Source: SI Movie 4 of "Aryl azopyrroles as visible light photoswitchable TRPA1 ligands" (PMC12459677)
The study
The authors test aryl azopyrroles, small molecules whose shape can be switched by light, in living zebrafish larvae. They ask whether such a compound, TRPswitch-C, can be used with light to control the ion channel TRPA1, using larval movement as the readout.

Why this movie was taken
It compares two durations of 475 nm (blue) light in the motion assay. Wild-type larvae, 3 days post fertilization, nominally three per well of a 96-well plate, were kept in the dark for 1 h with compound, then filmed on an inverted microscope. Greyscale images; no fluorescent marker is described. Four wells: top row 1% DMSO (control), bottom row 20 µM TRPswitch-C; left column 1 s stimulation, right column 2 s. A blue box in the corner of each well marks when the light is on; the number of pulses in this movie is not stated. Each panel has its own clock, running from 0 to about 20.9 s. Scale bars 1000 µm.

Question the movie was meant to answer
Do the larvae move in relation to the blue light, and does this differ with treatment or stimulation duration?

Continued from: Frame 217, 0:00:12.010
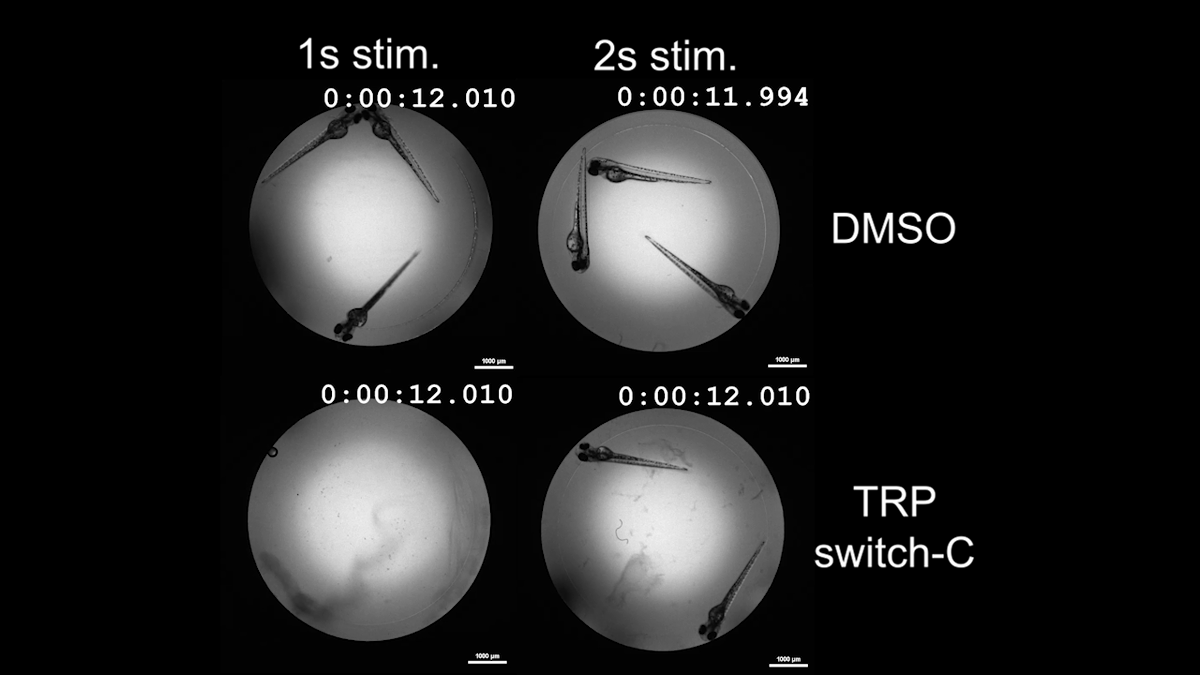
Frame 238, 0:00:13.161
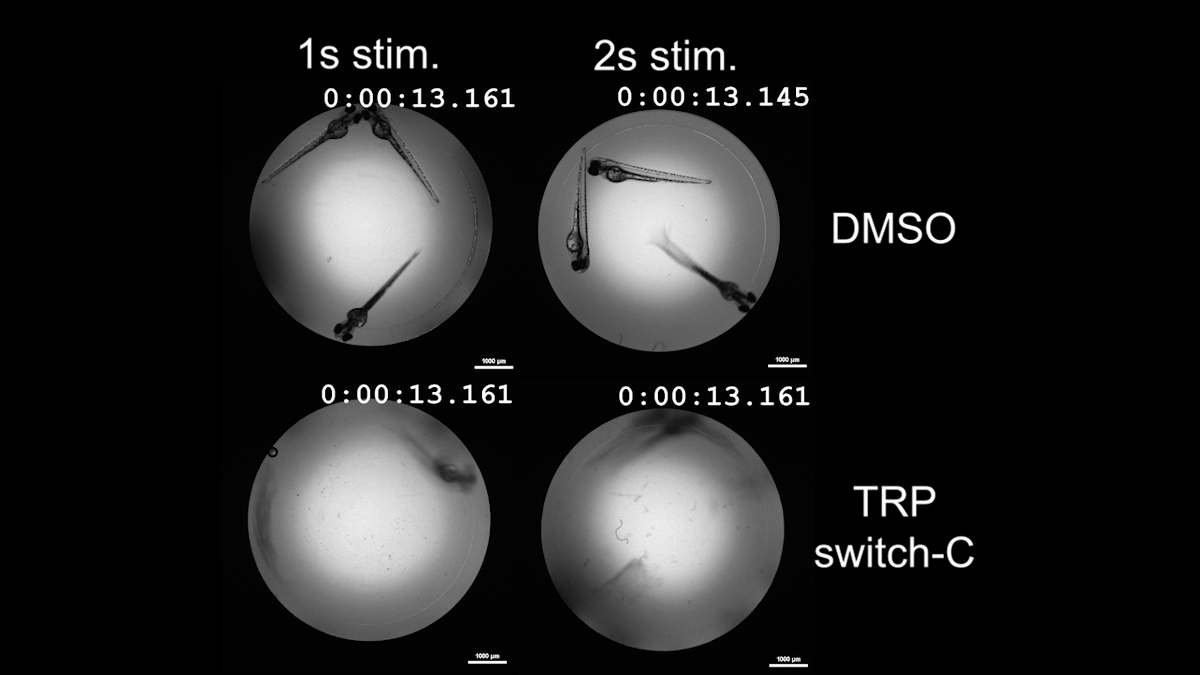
The TRPswitch-C larvae in the 2 s well have now switched from rest to vigorous swimming. Both larvae in focus leave their places within the same frame, between 12.06 and 12.11 s, about 0.05-0.2 s after light-off. They lay well apart, so one setting off the other is less likely than a shared cue: light-off itself, or switched compound reaching threshold in both. The wall shadow starts to change just after, as swimmers reach it, and by about 12.3 s three larvae can be told apart, so this well too holds three. They then circle as blurred bodies with brief pauses. They can evidently respond, so poor uptake or lasting desensitization is not the reason for their delay, yet they started about 1.4 s later than the first swimmer in the 1 s well.

The 1 s treated larvae remain active about two seconds after their light ended, so their swimming drive persists.

One 2 s DMSO larva bends its trunk slightly at about 12.5 s and is beating its tail by 12.65 s, its head staying near the wall and its tail blurring into a fork through 13.15 s. This could be a spontaneous bout or a delayed response to light, so light alone cannot be called inert. The other five controls stay still, leaving the treatment difference strong but Trpa1b's role unproven.

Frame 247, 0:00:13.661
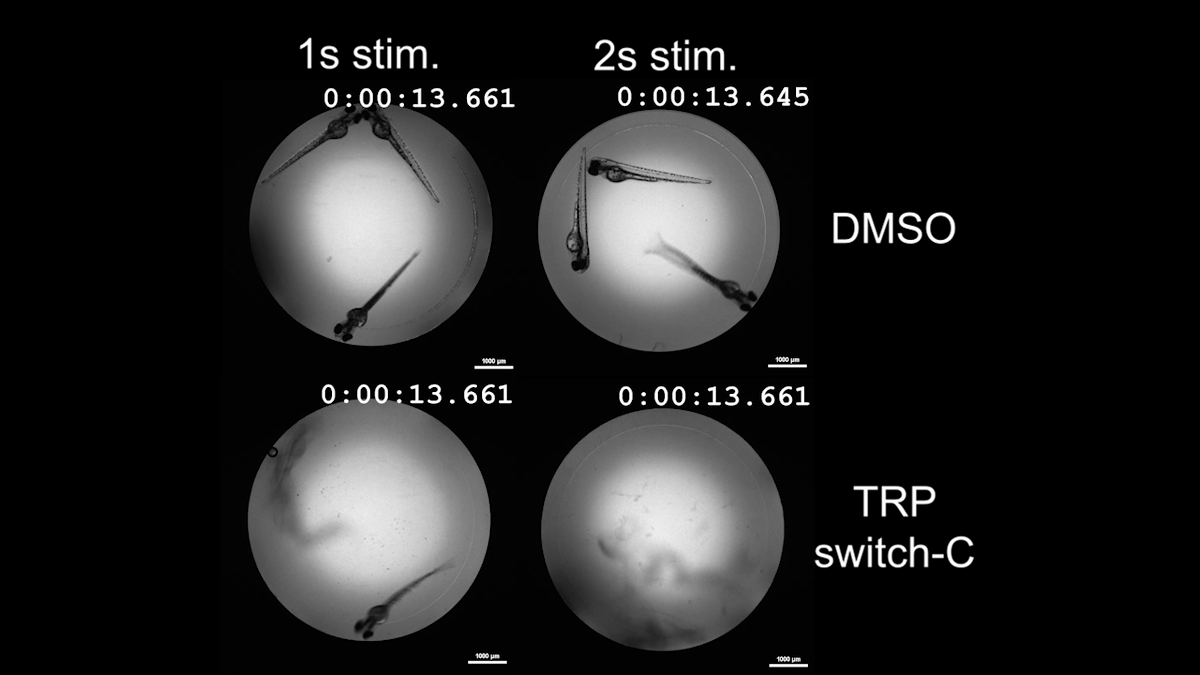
The treated larvae are still swimming vigorously, about 2.6 s after light-off in the 1 s well and 1.6 s in the 2 s well. In the 1 s well, one larva curls into a tight loop near the wall, and within about 0.2-0.3 s a larva, probably the same one, crosses the open centre. This sharp bend followed by fast swimming resembles an escape sequence, and its forked tail blur shows left-right beating, so spinal alternation is intact and this is not a seizure-like rigid contraction. All three larvae of this well can be told apart by about 13.5 s. One ends in focus by the wall, perhaps only pausing; its two wellmates and the 2 s treated larvae remain blurred by motion.

The same 2 s DMSO larva keeps beating its tail, but its head presses against the wall, so it gains no distance. Its two wellmates lie within about 2 mm of the beating tail and do not stir. Water movement alone therefore does not readily recruit resting neighbours in a control well, which modestly weakens that explanation for the treated larvae, where direct contact is also possible. Persistent Trpa1b activity or lasting arousal both remain possible.

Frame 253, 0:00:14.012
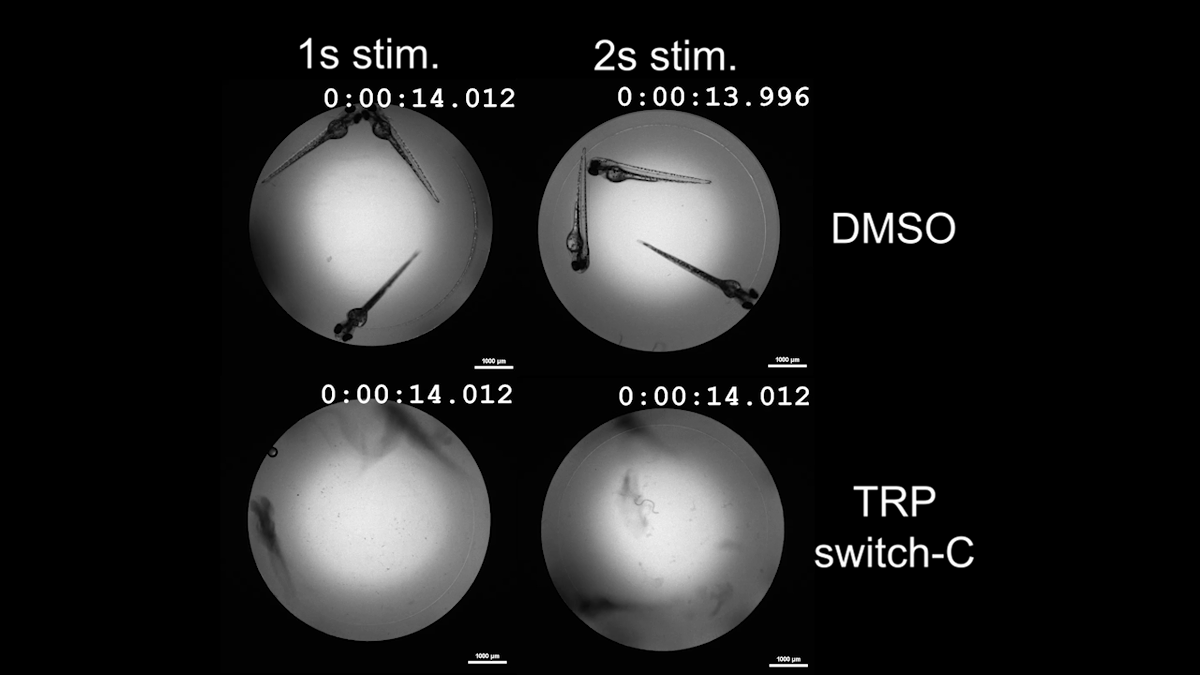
The TRPswitch-C larvae in the 1 s well still swim nearly 3 s after light-off. One circles almost the whole wall in about 0.35 s, roughly 50 mm/s, so spinal circuits are still driving strong trunk contractions. The larva resting by the wall launches between 13.76 and 13.81 s, just after a swimmer passes its tail. Contact or water movement may have triggered touch or lateral-line neurons, perhaps already sensitized by active Trpa1b, so its restart is not clearly independent.

Three moving bodies are present here at once, but they cross and blur so often that individual swimmers cannot be followed with confidence.

In the 2 s treated well, the blurred larvae still shift along the wall.

The active 2 s DMSO larva stops by about 13.9 s, after just over a second of beating, and its tail lies straight. The other controls stay still. Its self-limited bout contrasts with the treated larvae's longer activity.

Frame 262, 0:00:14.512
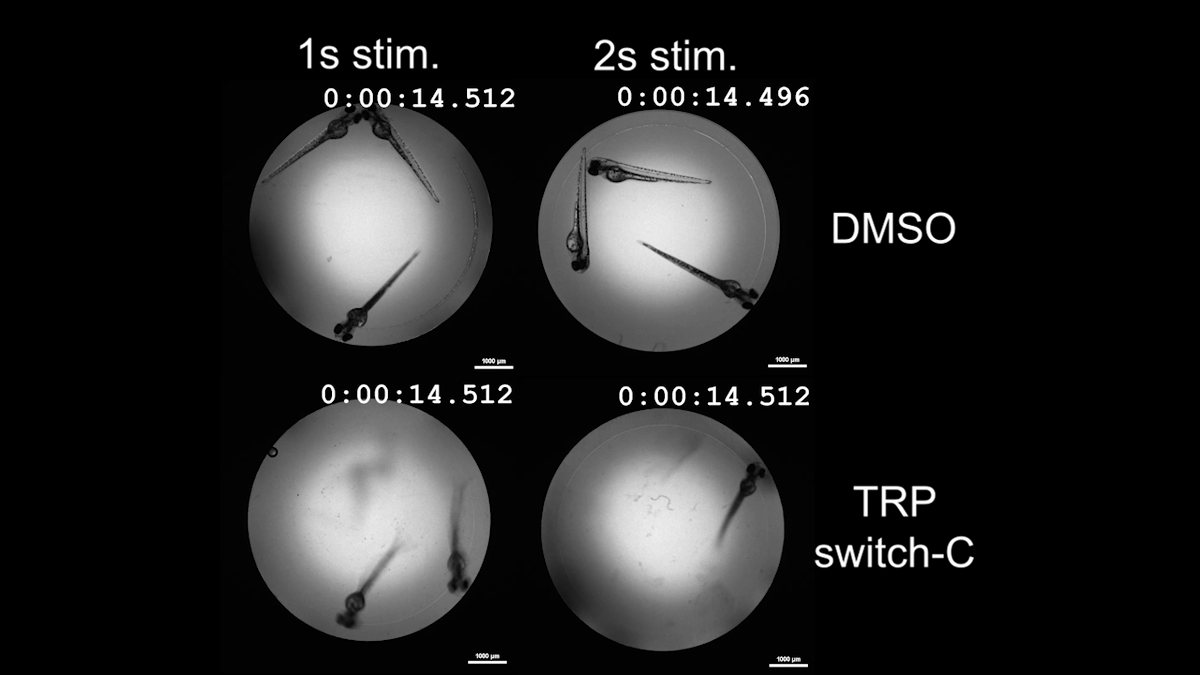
The treated larvae are still being driven to swim, but now in fits and starts, about 3.5 s after light-off in the 1 s well and 2.5 s in the 2 s well. In the 1 s well, one larva rests by the wall from about 14.11 to 14.21 s and is moving again by 14.31 s. A body curls tightly, and another view catches an S-shaped one, as expected when contraction travels along the trunk muscle with opposite sides active at different levels. The spinal circuits are patterning strong bends, so this is not rigid spasm. Two larvae are now in focus while the third blurs across the open centre, so pausing and swimming are not synchronized between wellmates.

In the 2 s treated well, one larva comes into focus with its head at the wall, perhaps pausing or tiring. Wall contact could excite trigeminal touch neurons and help restart swimming, alongside lingering Trpa1b activity or arousal. All six controls stay still.

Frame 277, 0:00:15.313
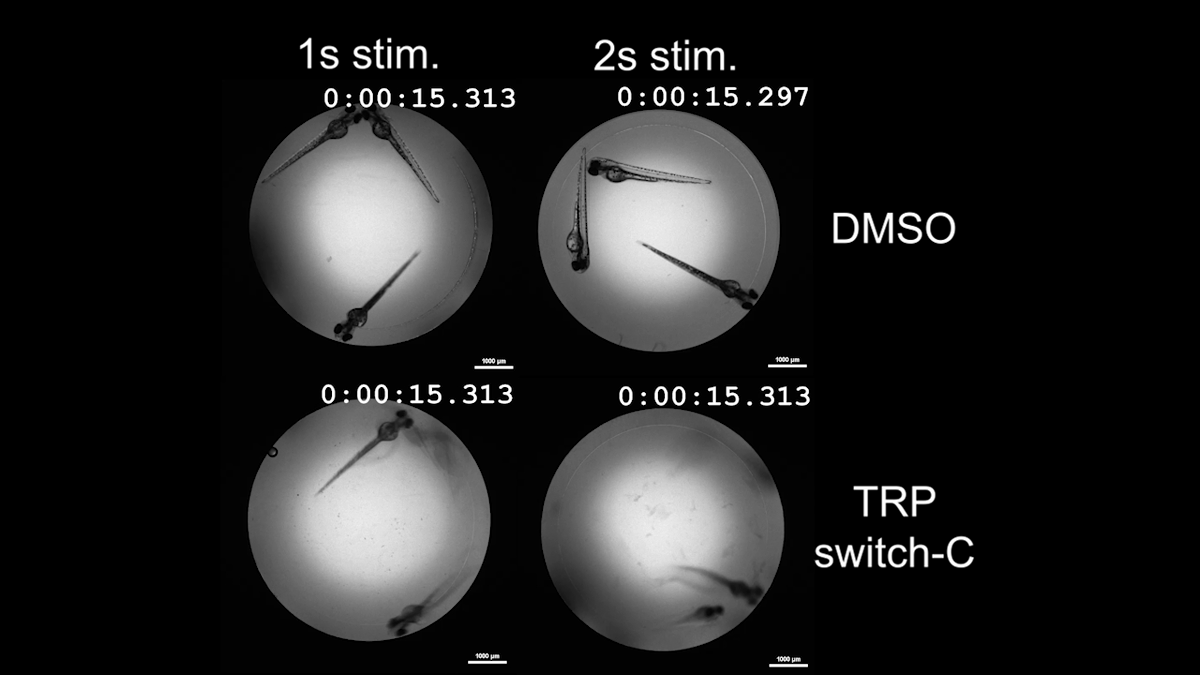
The treated larvae still alternate pauses with vigorous swimming, about 4.3 s after light-off in the 1 s well and 3.3 s in the 2 s well. Their motor drive is therefore lasting but not continuous: intermittent sensory firing from residual Trpa1b activity, or an aroused hindbrain, would both produce this.

In the 1 s well, one larva rests by the wall from about 14.6 to 15.2 s, even as a blurred swimmer passes its tail and trunk and then presses around its head. By 15.26 s its resting place is empty. Head contact probably excited its trigeminal touch neurons, although the bout could have started on its own, and it came only after a few tenths of a second of contact. Another larva settles by 15.06 s and stays put.

In the 2 s well, the larva at the wall restarts between 14.66 and 14.76 s, and two larvae end near each other, one with a beating, blurred tail. The third is probably the soft dark shadow that now stays by the opposite wall, apparently at rest. No control swims.

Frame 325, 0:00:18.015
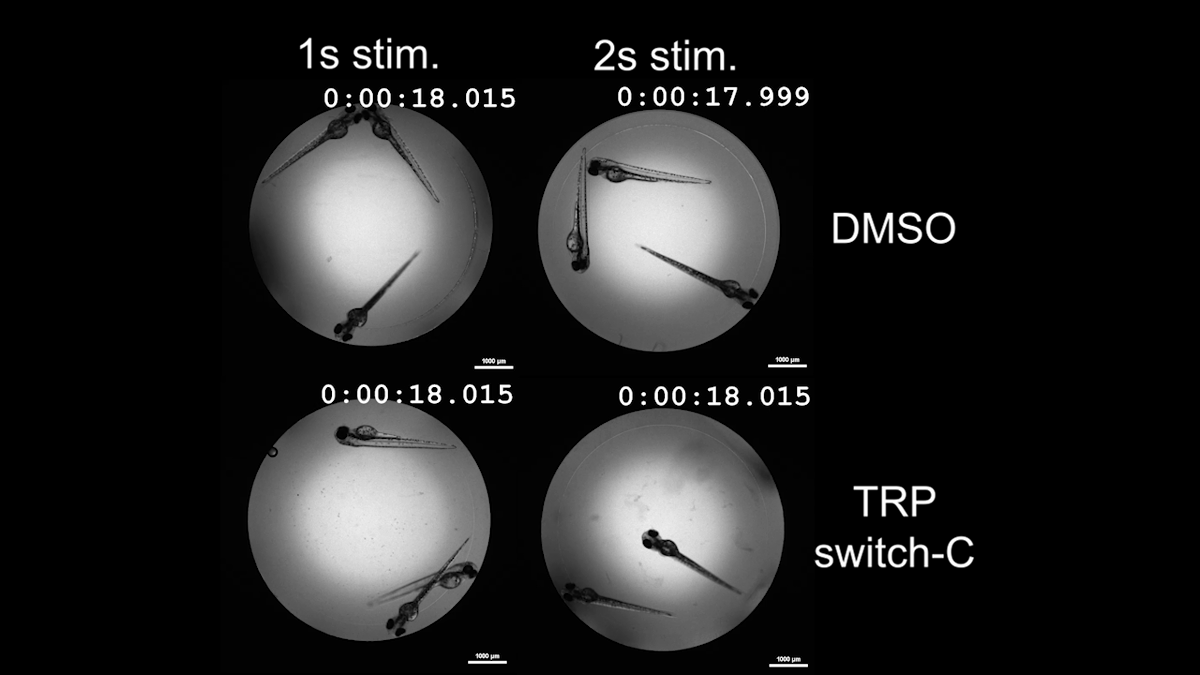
The treated larvae have now stopped swimming and returned to rest. In the 1 s well, one lies by the wall by 15.56 s and rolls slowly onto its side; another holds still near it across the well; and the third sharpens slowly until about 18.0 s without visible tail beats, probably sinking, since most larvae this age lack an inflated swim bladder. In the 2 s well, two larvae still beat or bend beside the wall at 15.76 s. One jumps away just after 15.9 s, and by 16.3 s they lie apart and stay put.

Swimming therefore ended about 5 s after light-off in the 1 s well and about 4 s in the 2 s well, so the longer pulse did not visibly prolong it. TRPswitch-C relaxing in the dark, Trpa1b desensitizing, fading hindbrain arousal or fatigue could each explain the stop; a second pulse could test whether they remain responsive. Their straight tails argue against sustained contraction.

The third larva of the 2 s well is probably the nearly still shadow by the wall. No control swims, but the 2 s DMSO larva that beat its tail earlier gives one small trunk flick at about 17.65 s, and the head-to-head pair in the 1 s DMSO well shifts very slightly at about 16.5 s.

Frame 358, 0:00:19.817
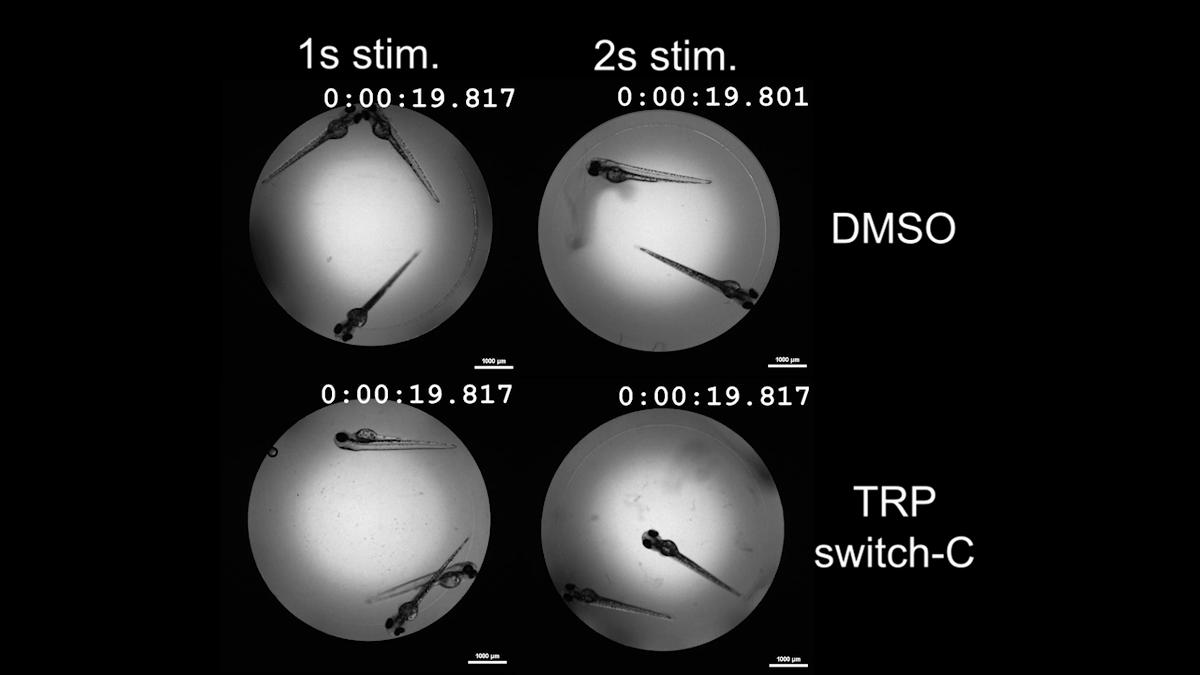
A DMSO larva in the 2 s well has started to swim with neither the compound nor blue light acting on it. It lay still on its side through 19.55 s. By 19.80 s its resting place is empty and only a soft, curved blur remains, probably because it is bending quickly and has risen off the bottom. It appears to be a different animal from the control that beat its tail earlier.

This comes almost 8 s after light-off, so a spontaneous bout from hindbrain and spinal circuits is the simplest explanation, though a very late after-effect of light is possible. The neighbour whose head lay beside its tail stays put, so this launch has not yet triggered a touch response there.

Controls therefore have a low, scattered background of swimming. Individual treated bouts could be spontaneous, but their clustering within about 2 s of light onset is harder to explain that way. The treated larvae remain at rest apart from slight settling, so their drive has not returned.

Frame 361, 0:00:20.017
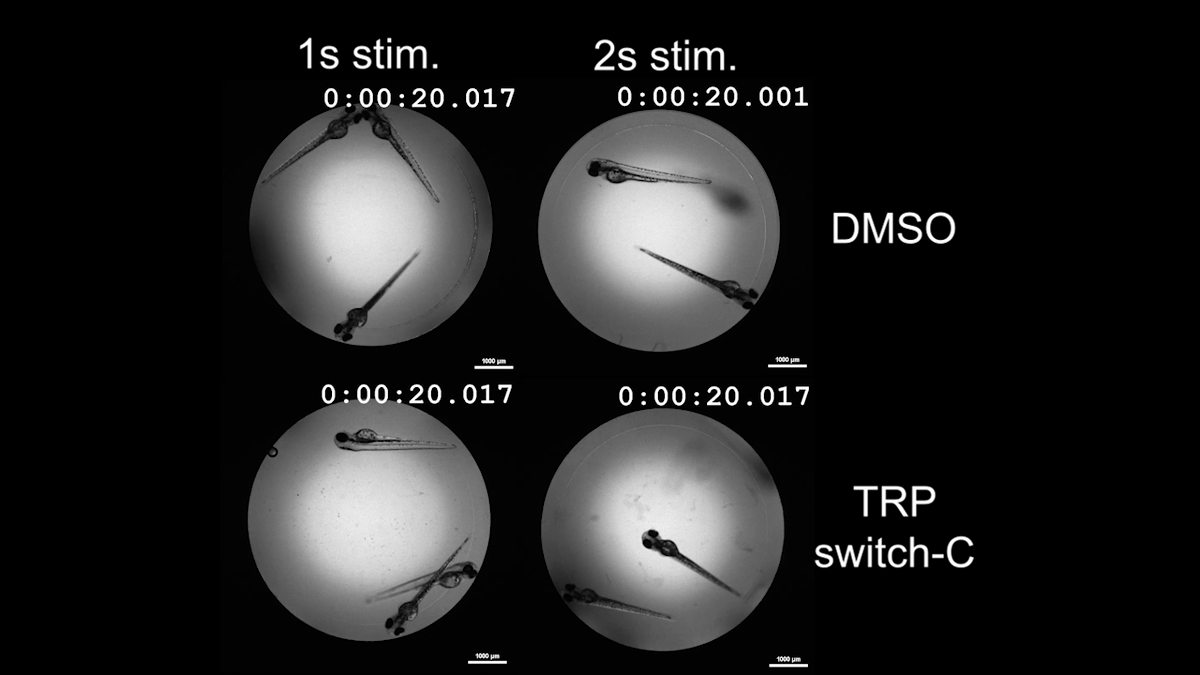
The control larva that launched in the 2 s DMSO well has turned its initial bend into forward swimming. It bends sharply beside its neighbour's head, then travels along that neighbour's body and past its tail tip, covering about 3 mm in 0.2 s. At roughly 15 mm/s it is well below the 50 mm/s or so estimated for a treated larva circling its well. A turn followed by modest forward swimming fits an ordinary spontaneous bout, in which the hindbrain sets the turn and spinal circuits drive the tail. One bout cannot define a treatment difference in speed.

The swimmer stays out of focus, so it is probably passing above its neighbour. That neighbour does not stir, so close passage and its wake do not readily trigger a touch or lateral-line response in a resting control. This further weakens wake as a full explanation for the treated bouts, unless TRPswitch-C had sensitized those larvae. The treated larvae remain at rest.

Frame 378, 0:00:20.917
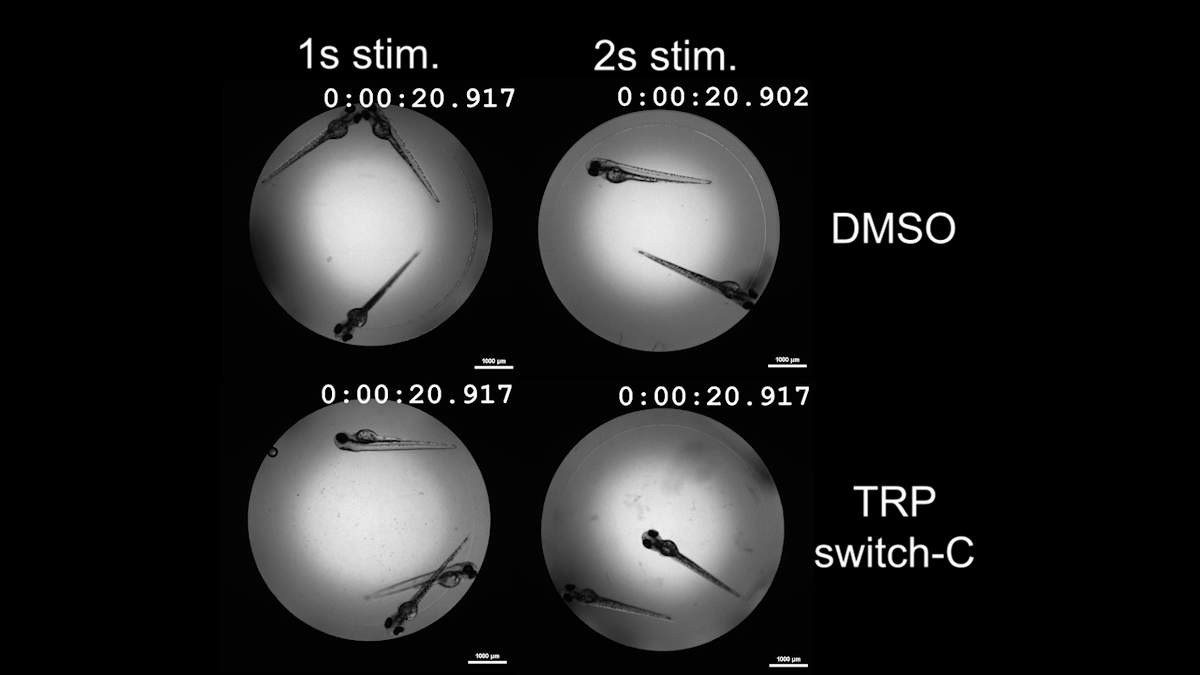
The control swimmer in the 2 s DMSO well is ending its bout: its blurred shape moves at about 6 mm/s until 20.15 s, then only 1-2 mm/s along the wall. Hindbrain and spinal drive has probably faded, leaving it to glide and drift, though wall contact may also brake it. This brief, self-limited effort suits a spontaneous bout. As it reaches the larva beside the wall, that neighbour's trunk and yolk shift slightly without tail beats, perhaps a passive roll from water or contact.

The treated larvae remain at rest with straight tails, so swimming has not resumed in the roughly 9-10 s since their light ended. No second pulse occurs here, so the movie cannot separate TRPswitch-C relaxation from Trpa1b desensitization or fatigue.

Overall, clustered, vigorous swimming followed blue light only with TRPswitch-C, and 2 s gave no clear advantage over 1 s. That fits Trpa1b activation, but proof needs larvae lacking the channel or a blocker, and more wells.

